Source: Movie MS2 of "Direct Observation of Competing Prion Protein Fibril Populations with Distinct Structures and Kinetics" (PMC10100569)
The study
The authors use total internal reflection fluorescence microscopy (TIRFM) to follow individual PrP amyloid particles on glass, varying monomer concentration, denaturant concentration and temperature. It is a cell-free system using recombinant mouse PrP residues 91–231 (MoPrP 91).

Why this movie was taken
It is part of the basic description of the assay. Pre-formed MoPrP 91 amyloid seeds were deposited on the coverslip, unbound seed was removed, and 1 μM MoPrP 91 monomer was added in 2 M guanidine hydrochloride (a denaturant) at 37 °C. Nile Blue (400 nM), a dye whose fluorescence is greatly enhanced on binding amyloid, shows PrP amyloid as bright signal in greyscale. Single panel, one field of view; images 15 min apart. A progress bar runs from 0 to 47.2 h. Scale bar 10 μm.

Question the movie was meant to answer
What happens over time to individual surface-bound seeds supplied with monomer, and do their shape, extent and brightness change in the same way across the field?

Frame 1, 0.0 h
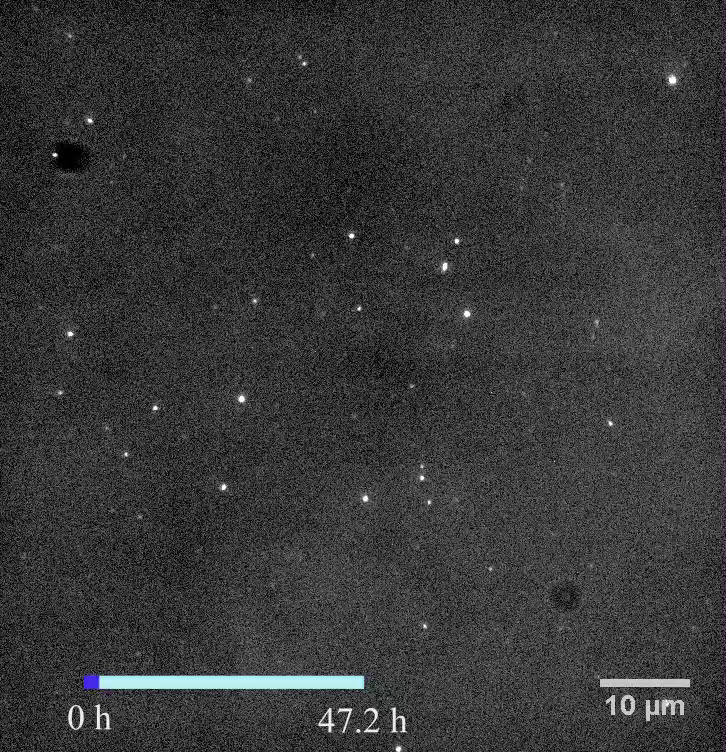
The system is a cell-free version of prion-like propagation: amyloid seeds of recombinant mouse PrP 91–231 sit on glass, bathed in monomer of the same protein. In amyloid generally, the ends of a seed act as templates: an incoming monomer refolds, stacks onto the exposed β-sheet edge and becomes the next template, so fibrils lengthen from their tips. For PrP the monomer must first give up its largely α-helical native fold, and 2 M guanidine at 37 °C probably lowers that barrier by partly destabilising it, while also weakening the contacts that hold fibrils together. Nile Blue reports amyloid already formed, and the evanescent field limits detection to assemblies near the glass, so a fibril growing up into solution could be missed.

At the start, the seeds are sparse and well separated, mostly diffraction-limited spots, with one slightly elongated particle among them. Their brightness varies widely, which suggests different amounts of amyloid per seed, or different dye binding or distance from the surface. No extended fibrils are visible, and the diffuse background probably comes from free dye. The experiment now asks which seeds are competent to elongate, in which directions, and whether they share one rate and one Nile Blue brightness, or differ as structurally distinct templates might.

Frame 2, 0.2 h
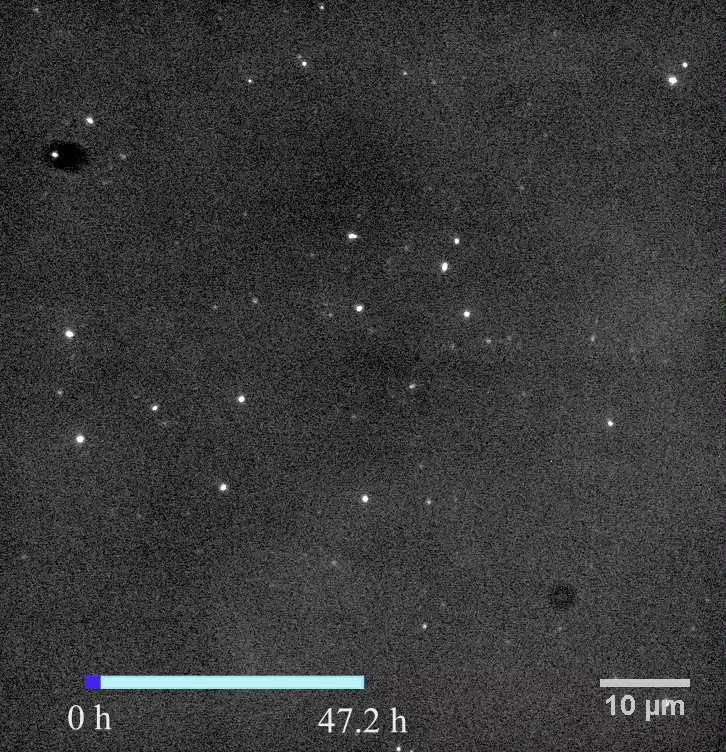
In this first 15 minutes the particles mainly exchange with the surface, and templated growth is not yet clear. Most bright seeds stay put, still compact, so they are firmly attached. Others come and go: a particle as bright as the established seeds appears on bare glass on the left, another appears beside the bright seed at upper right, and several small ones vanish, including one in the close group below centre. Residual seeds or fragments landing and weakly held ones leaving probably explain this; a bright particle in a single interval is harder to explain by new nucleation. Loss of signal could also mean dissolution in guanidine or bleaching.

The best candidate for elongation is the seed above centre, now stretched to one side by under half a micrometre, though a second particle landing beside it would look the same. A seed just below it brightens without lengthening, perhaps by adding amyloid below the resolution limit or by settling closer to the glass. Continued extension would favour growth.

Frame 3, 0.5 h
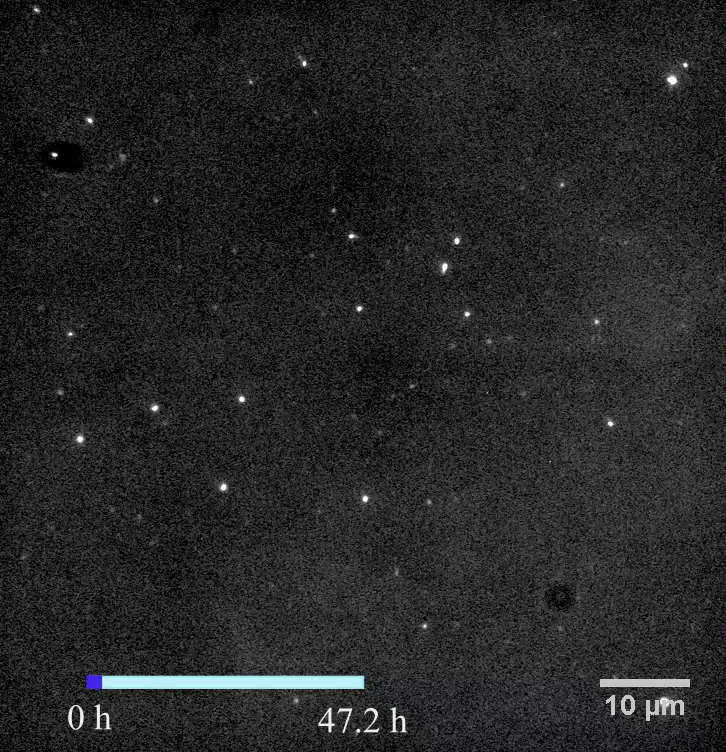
Exchange between the surface and solution still dominates, and growth remains tentative. Faint particles appear on bare glass, including one up and to the left of the stretched seed, while others disappear, which fits weakly held amyloid fragments landing and leaving.

The side extension on the seed above centre persists, but it is dimmer and hardly longer. This weakens the case for steady elongation: the extension may be a loosely attached fragment, or a thin fibril end moving within the evanescent field. The bright seed to its right and slightly lower now tapers into a short tail on its lower side, making it a new candidate for one-ended growth, though a small neighbour landing there would look similar.

Brightness also changes in opposite directions: one seed at the left dims sharply in place while another nearby brightens, and most others hold steady. Uniform bleaching or focus drift cannot explain that, so attachment, dye binding or amyloid content probably changes particle by particle.

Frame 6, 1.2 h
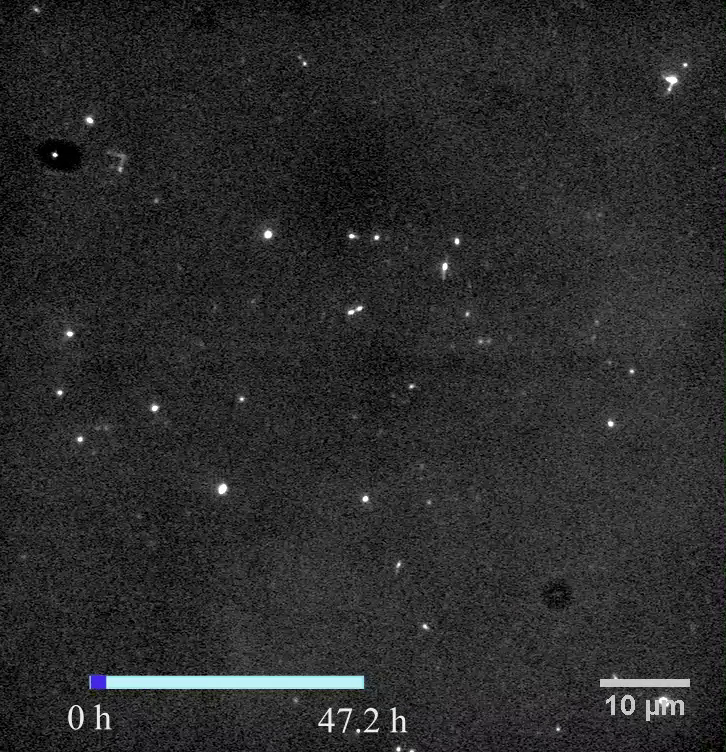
Templated elongation now looks real in several seeds, though not all. The seed with the short lower tail keeps extending it in the same direction, by roughly half a micrometre in 45 minutes, which supports growth from an end over a neighbour landing. The seed just below the earlier stretched one elongates on one side, then becomes two bright beads about 1 μm apart. Stepwise extension fits growth, with the outer bead perhaps being thicker amyloid or a second particle landing there. The bright seed at upper right sprouts a lower arm and irregular edges, suggesting a cluster with several growing ends.

At upper left, a faint spot becomes a thin, dim hook, so extent and Nile Blue brightness need not rise together; this may reflect thinner or structurally different amyloid.

Other seeds stay compact, some dim, and the stretched seed's side extension has stalled. Landing also continues: a very bright particle appears within one interval, then holds steady, as expected for pre-formed amyloid.

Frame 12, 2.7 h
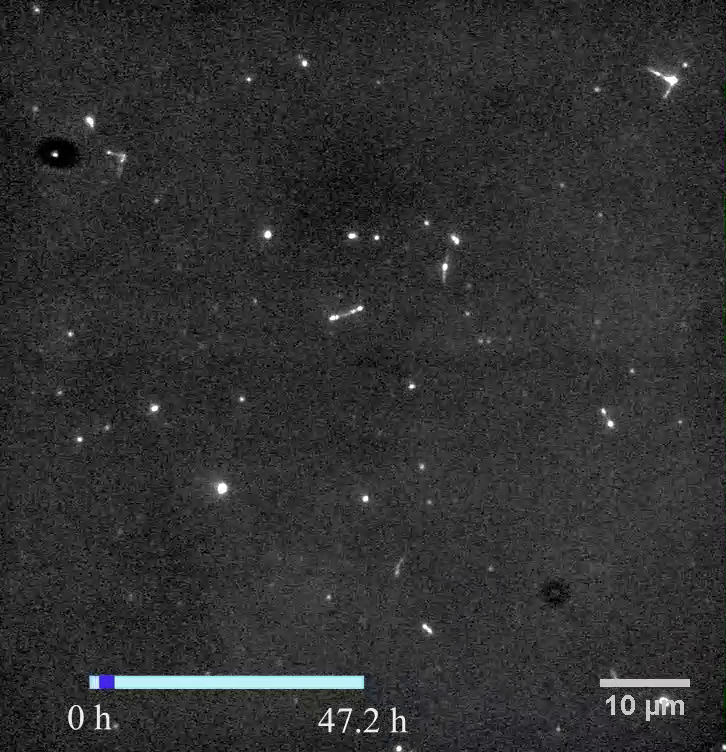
Templated elongation is now the main process in a subset of seeds, and it is strongly one-ended and uneven in time. The two-bead seed below centre becomes a beaded fibril over 3 μm long. One end stays put while the other advances about 2 μm, mostly between 1.7 and 2.5 h, then shows little further extension. That makes chance landing unlikely and suggests the two ends add monomer at different rates, or that one is blocked, perhaps by the glass. Its leading tip is dim at first and brightens later, so Nile Blue signal partly lags length. Later thickening or tip settling toward the glass could explain this.

The upper-right cluster sends out a second arm over 2 μm long, mainly after 2 h, confirming several growing ends. The seed at right extends a faint process that ends in a bright spot. The earlier tailed seed barely lengthens below but gains a faint upper arm, so its growth may not be strictly one-ended. Other bright seeds stay compact, and two at left dim.

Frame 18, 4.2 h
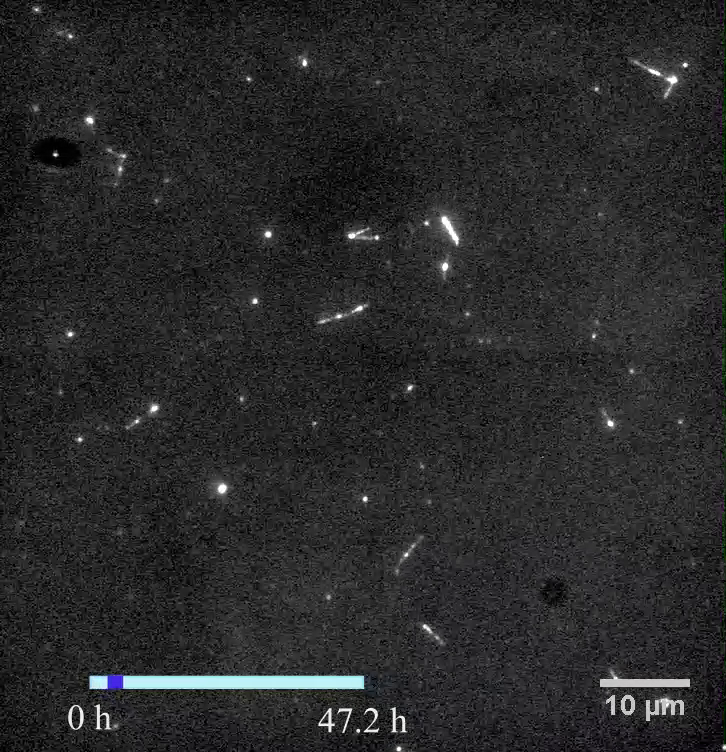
Templated elongation now recruits seeds that had stayed compact, so growth begins after a different delay at each seed. The seed above centre, whose growth I called stalled, restarts after 3 h and sends out two diverging arms, one reaching its neighbour. The upper-right cluster's second arm adds about 2 µm at a nearly even pace, while the beaded fibril largely pauses until 3.5 h and then advances over 1 µm at the same end. Stop-and-go growth could mean misfolded monomers or surface contacts temporarily block a tip. A compact seed at left gains a faint arm over 3 µm long between 3.5 and 4.2 h, but roughly 2 µm of it shows up in a single image. That is faster than neighbouring tips, so a thin arm may first have grown off the glass and then settled.

The very bright 3 µm rod at right of centre appears full-length within 15 minutes, over a seed that was already slightly elongated along the same line, then barely changes. A stretch tethered at that seed lying down into the evanescent field, or a preformed bundle landing, is likelier than growth in place. The tailed seed's upper arm dims and returns without being lost, and other bright seeds remain inactive.

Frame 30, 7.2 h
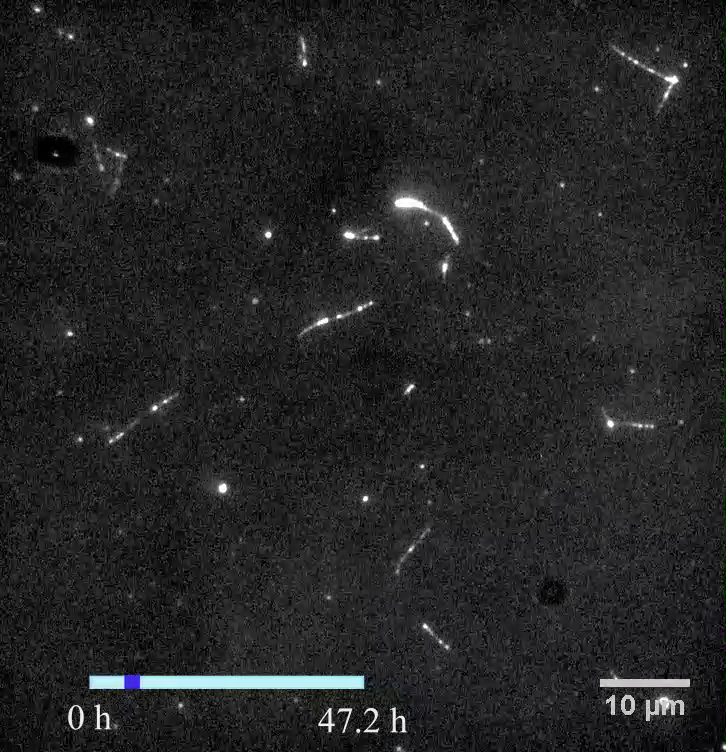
Templated elongation now proceeds from both ends of some fibrils, so the one-ended growth I stressed earlier was partly a difference in delay and rate. The left fibril lengthens at its lower end and, after about 5 h, extends a second arm opposite, reaching roughly 9 µm overall. The beaded fibril reaches a similar length, advancing over 2 µm at one end and about 1 µm at the other. Late starters continue: the top seed grows a 3 µm arm, mainly after 6.2 h, and the right seed sends out a faint arm that later becomes beaded. Other seeds stay compact.

The bright rod behaves differently. A separate-looking bright spot appears about 3 µm from its end by 5.2 h, becomes joined by a dimmer stretch, then lengthens into a thick head. Probably a bundle is arching off the glass and settling while growing, though a second bundle could have landed.

One seed at left dims, recovers and dims again, so its signal loss is reversible and need not mean dissolution.

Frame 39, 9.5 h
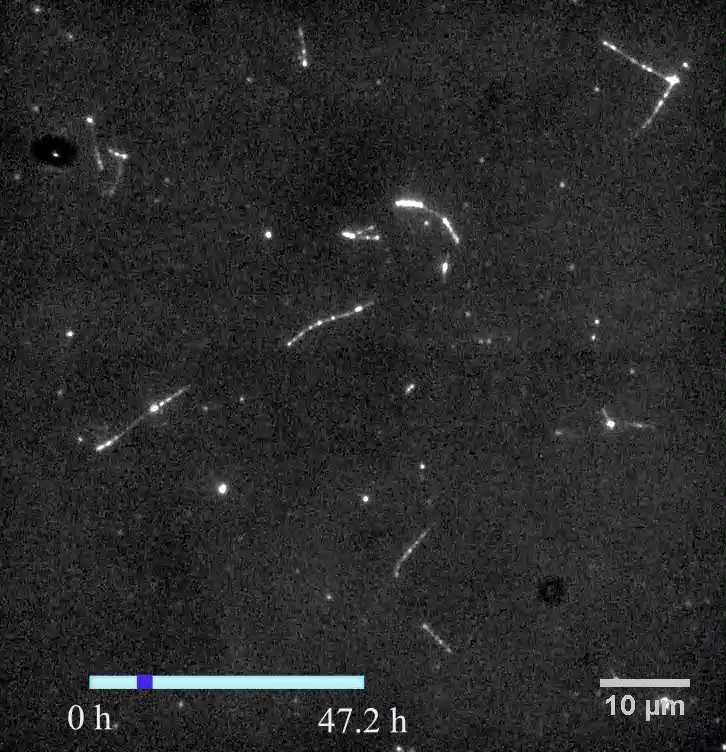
Templated elongation continues, but ends start and stop on their own schedules. Both ends of the left fibril pause until about 8 h, then advance together, the lower by nearly 2 µm and the upper by over 1 µm, so the fibril grows from about 9 to 12 µm. The beaded fibril does the reverse: its lower end gains roughly 1.5 µm by 8.2 h and then stops, with its other end stalled throughout. The upper-right cluster's two arms also part company. Its upper arm, which had lengthened at about 1 µm/h with little visible pausing, stops near 8 h at roughly 8 µm, while its lower arm adds over 2 µm. Such differences in shared monomer favour local control at the tip over depletion. Several compact seeds still have not grown.

The arched bundle's head dims and loses its glow after 8 h while its rod stays bright. Its earlier thickening was therefore probably partly glare or closer contact with the glass, not all added amyloid.

Beside the right seed, a faint segment about 4–6 µm away appears after 9 h. It could be a landed fibril, or the far part of one arching out of the evanescent field.

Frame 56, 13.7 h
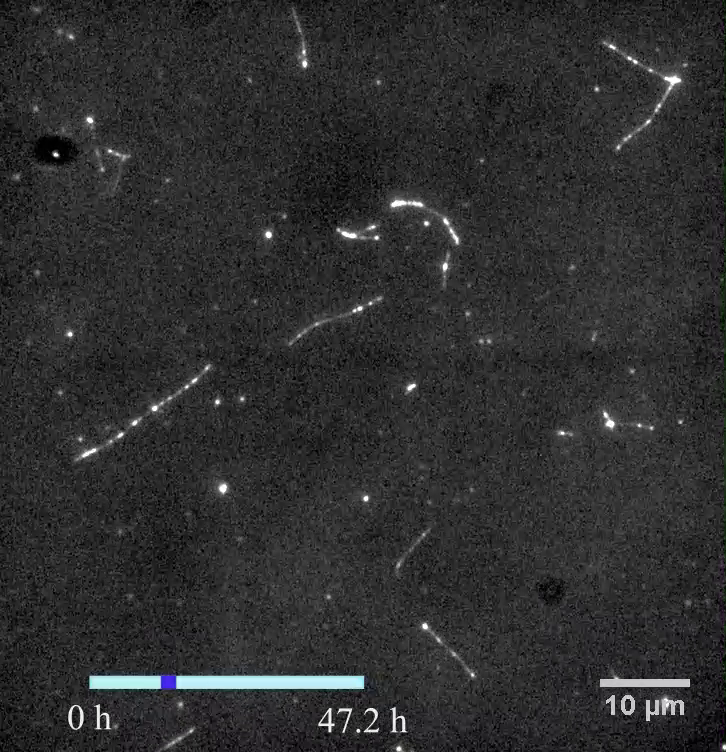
Templated elongation remains the main process, and the active end now switches within single fibrils. The left fibril grows from about 12 to 18 µm: its lower end gains nearly 3 µm, mostly before 11 h, then stalls, while the opposite end adds under 1 µm by 10.2 h, pauses until about 12 h and then adds some 2.5 µm. In the beaded fibril, the end that had stalled creeps forward about 1 µm while the lower end stays put. At least some stalled tips are thus temporarily blocked, perhaps by misfolded monomer or contact with the glass.

Three other tips each gain about 4 µm: the upper-right cluster's lower arm, the lowest central fibril and a fibril that enters the field from the lower edge. The lowest central fibril advances at about 1 µm/h and stops near 13 h, while its close neighbour does not grow, which argues against general monomer depletion. The forked seed starts a third arm late, yet several bright compact seeds still do not elongate.

Brightness remains a poor guide to growth: beads on the beaded fibril brighten and fade between images, and the upper-left fibrils dim along their length, probably through changing dye binding or surface contact.

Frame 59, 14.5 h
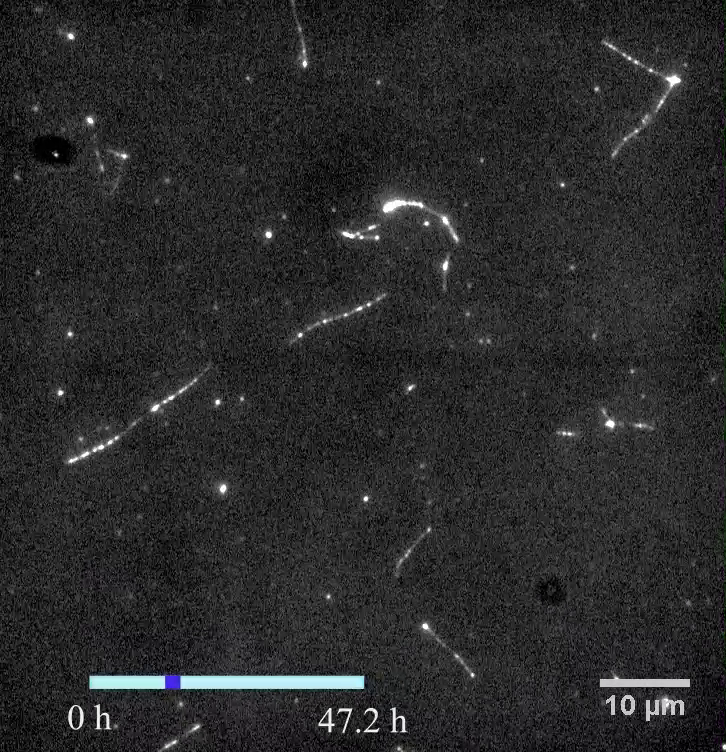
Templated elongation continues end by end. On the left fibril, the lower tip, stalled since about 11 h, resumes and adds roughly 1 µm, while the opposite tip stops and dims. The upper-right cluster's lower arm also gains nearly 1 µm with its other arm unchanged, and the beaded fibril's upper end creeps on by about half a micrometre. The lowest central fibril, stopped since about 13 h, does not move. Tips resuming and stopping side by side in shared monomer again favour local blocks, some of them reversible.

The arched bundle changes differently: after 14.2 h its head swells, brightens and reaches about 1 µm further within one image. Settling closer to the glass, or another assembly landing there, is likelier than growth alone, especially since this head has brightened and faded before. The forked seed meanwhile dims at its thick end, and beads rearrange along the long fibrils without matching length changes, so local dye binding or surface contact probably still fluctuates.

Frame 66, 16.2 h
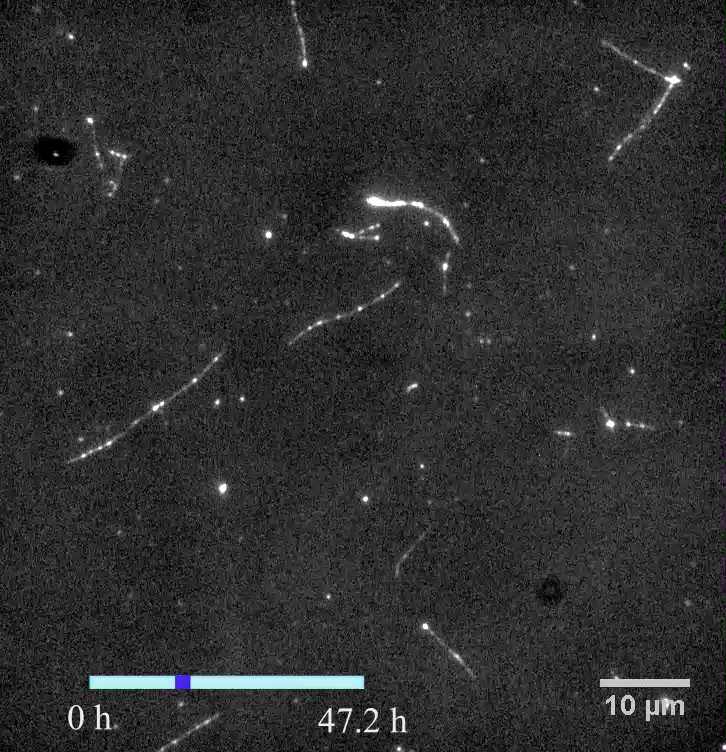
Active tips are now in a sustained elongation phase, and which tip is active has switched again. The left fibril's upper tip, which stopped last interval, adds about 2 µm at a fairly even pace, bringing the fibril to roughly 21 µm, while its lower tip stalls. The beaded fibril's upper end, until now creeping, also gains nearly 2 µm, and the fibril at the lower edge gains a similar amount. These rates, just over 1 µm/h, suggest that tips may add monomer at comparable speeds once unblocked and differ mainly in how long they pause. The lowest central fibril is still stalled.

The arched bundle's head dims at 14.7 h, then returns bright by 15.0 h over 1 µm further out and straighter, before creeping onward. The jump and changed course point to a loosely held end swinging and settling on the glass, with growth perhaps explaining the slower advance.

The left fibril's lower part and the short central fibril dim without shortening, so Nile Blue loss here is not tip disassembly.

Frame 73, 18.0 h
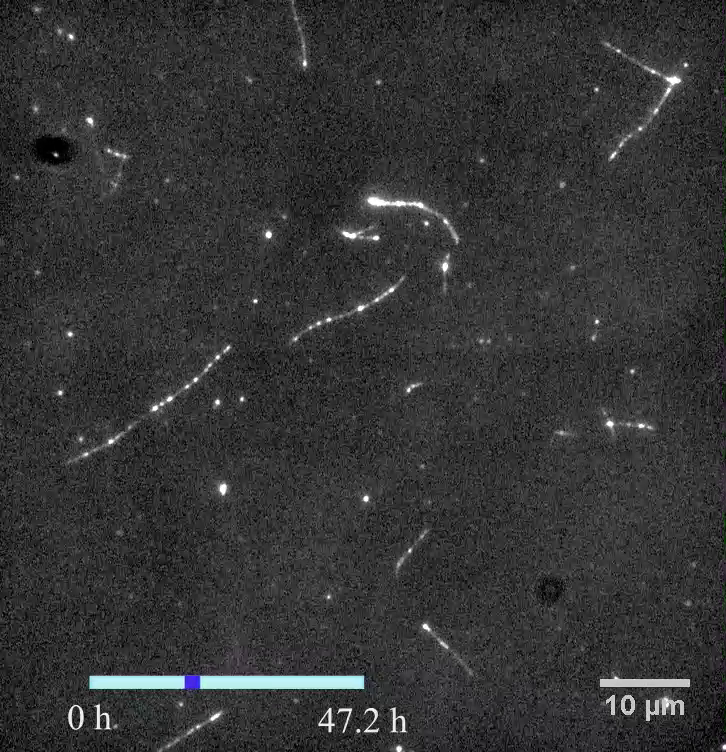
Elongation has slowed at most tips, so the "sustained phase" I described was really another short burst. The left fibril's upper tip adds under 1 µm by about 17.0 h, then stops. The beaded fibril's upper end gains up to 1 µm, about half its previous rate, and the upper-right cluster, lowest central fibril and arched bundle do not clearly lengthen. A shared slowdown could hint at falling monomer supply, but pauses coinciding by chance are as likely, given that tips have restarted before.

The forked seed shows a bright third arm about 3 µm long at 17.5 h, gone 15 minutes later. That is too fast for growth and shrinkage; probably a loose fibril dipped into the evanescent field, or a fragment briefly landed. Length near the glass may thus underestimate the amyloid present.

The arched bundle's rod dims without shortening, showing again that Nile Blue signal varies independently of length. At 17.0 h a compact particle to the right of the beaded fibril, present since the start and never elongated, disappears between images, so it probably detached. A faint particle between the two long fibrils brightens at the same time, but a particle at that site has flickered since the first image, so this need not be a new landing.

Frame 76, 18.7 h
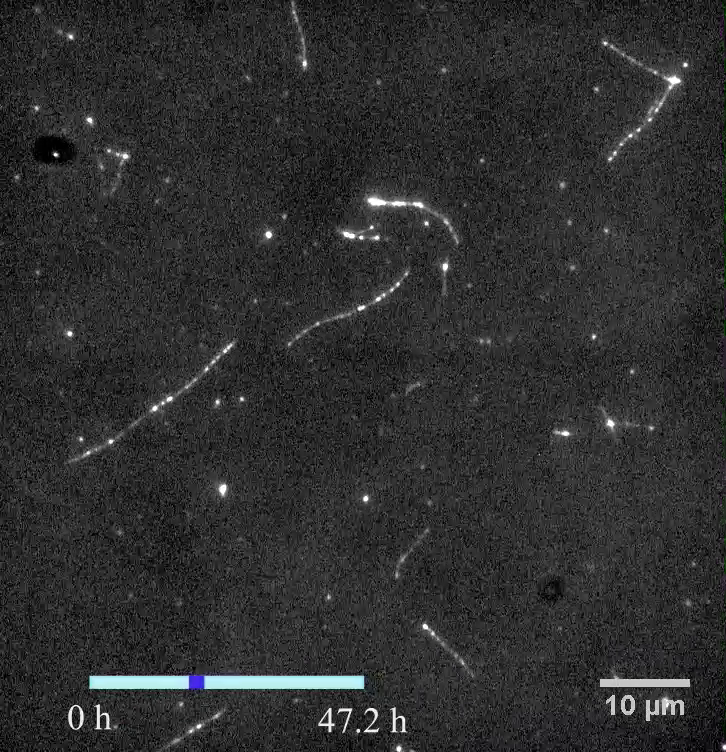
Templated elongation picks up again at several tips, which weakens the idea that last interval's slowdown reflected falling monomer supply. The beaded fibril's upper end adds about 1 µm, mostly in the final 15 minutes, while its lower end stays exactly where it stopped at about 8 h. The left fibril's upper tip restarts and adds nearly 1 µm while its lower tip stays stalled. The arched bundle and the lowest central fibril show no clear gain. Both long fibrils are therefore growing from one end only, as expected if each tip is blocked and released separately, and some blocks last many hours.

Nile Blue signal changes faster than growth could. The short central fibril brightens into a compact patch at 18.2–18.5 h, then fades along its length while its faint outline remains. The right seed's arm dims as the nearby segment brightens at one spot. Neighbouring assemblies changing in opposite directions point to local dye binding or contact with the glass, rather than bleaching.

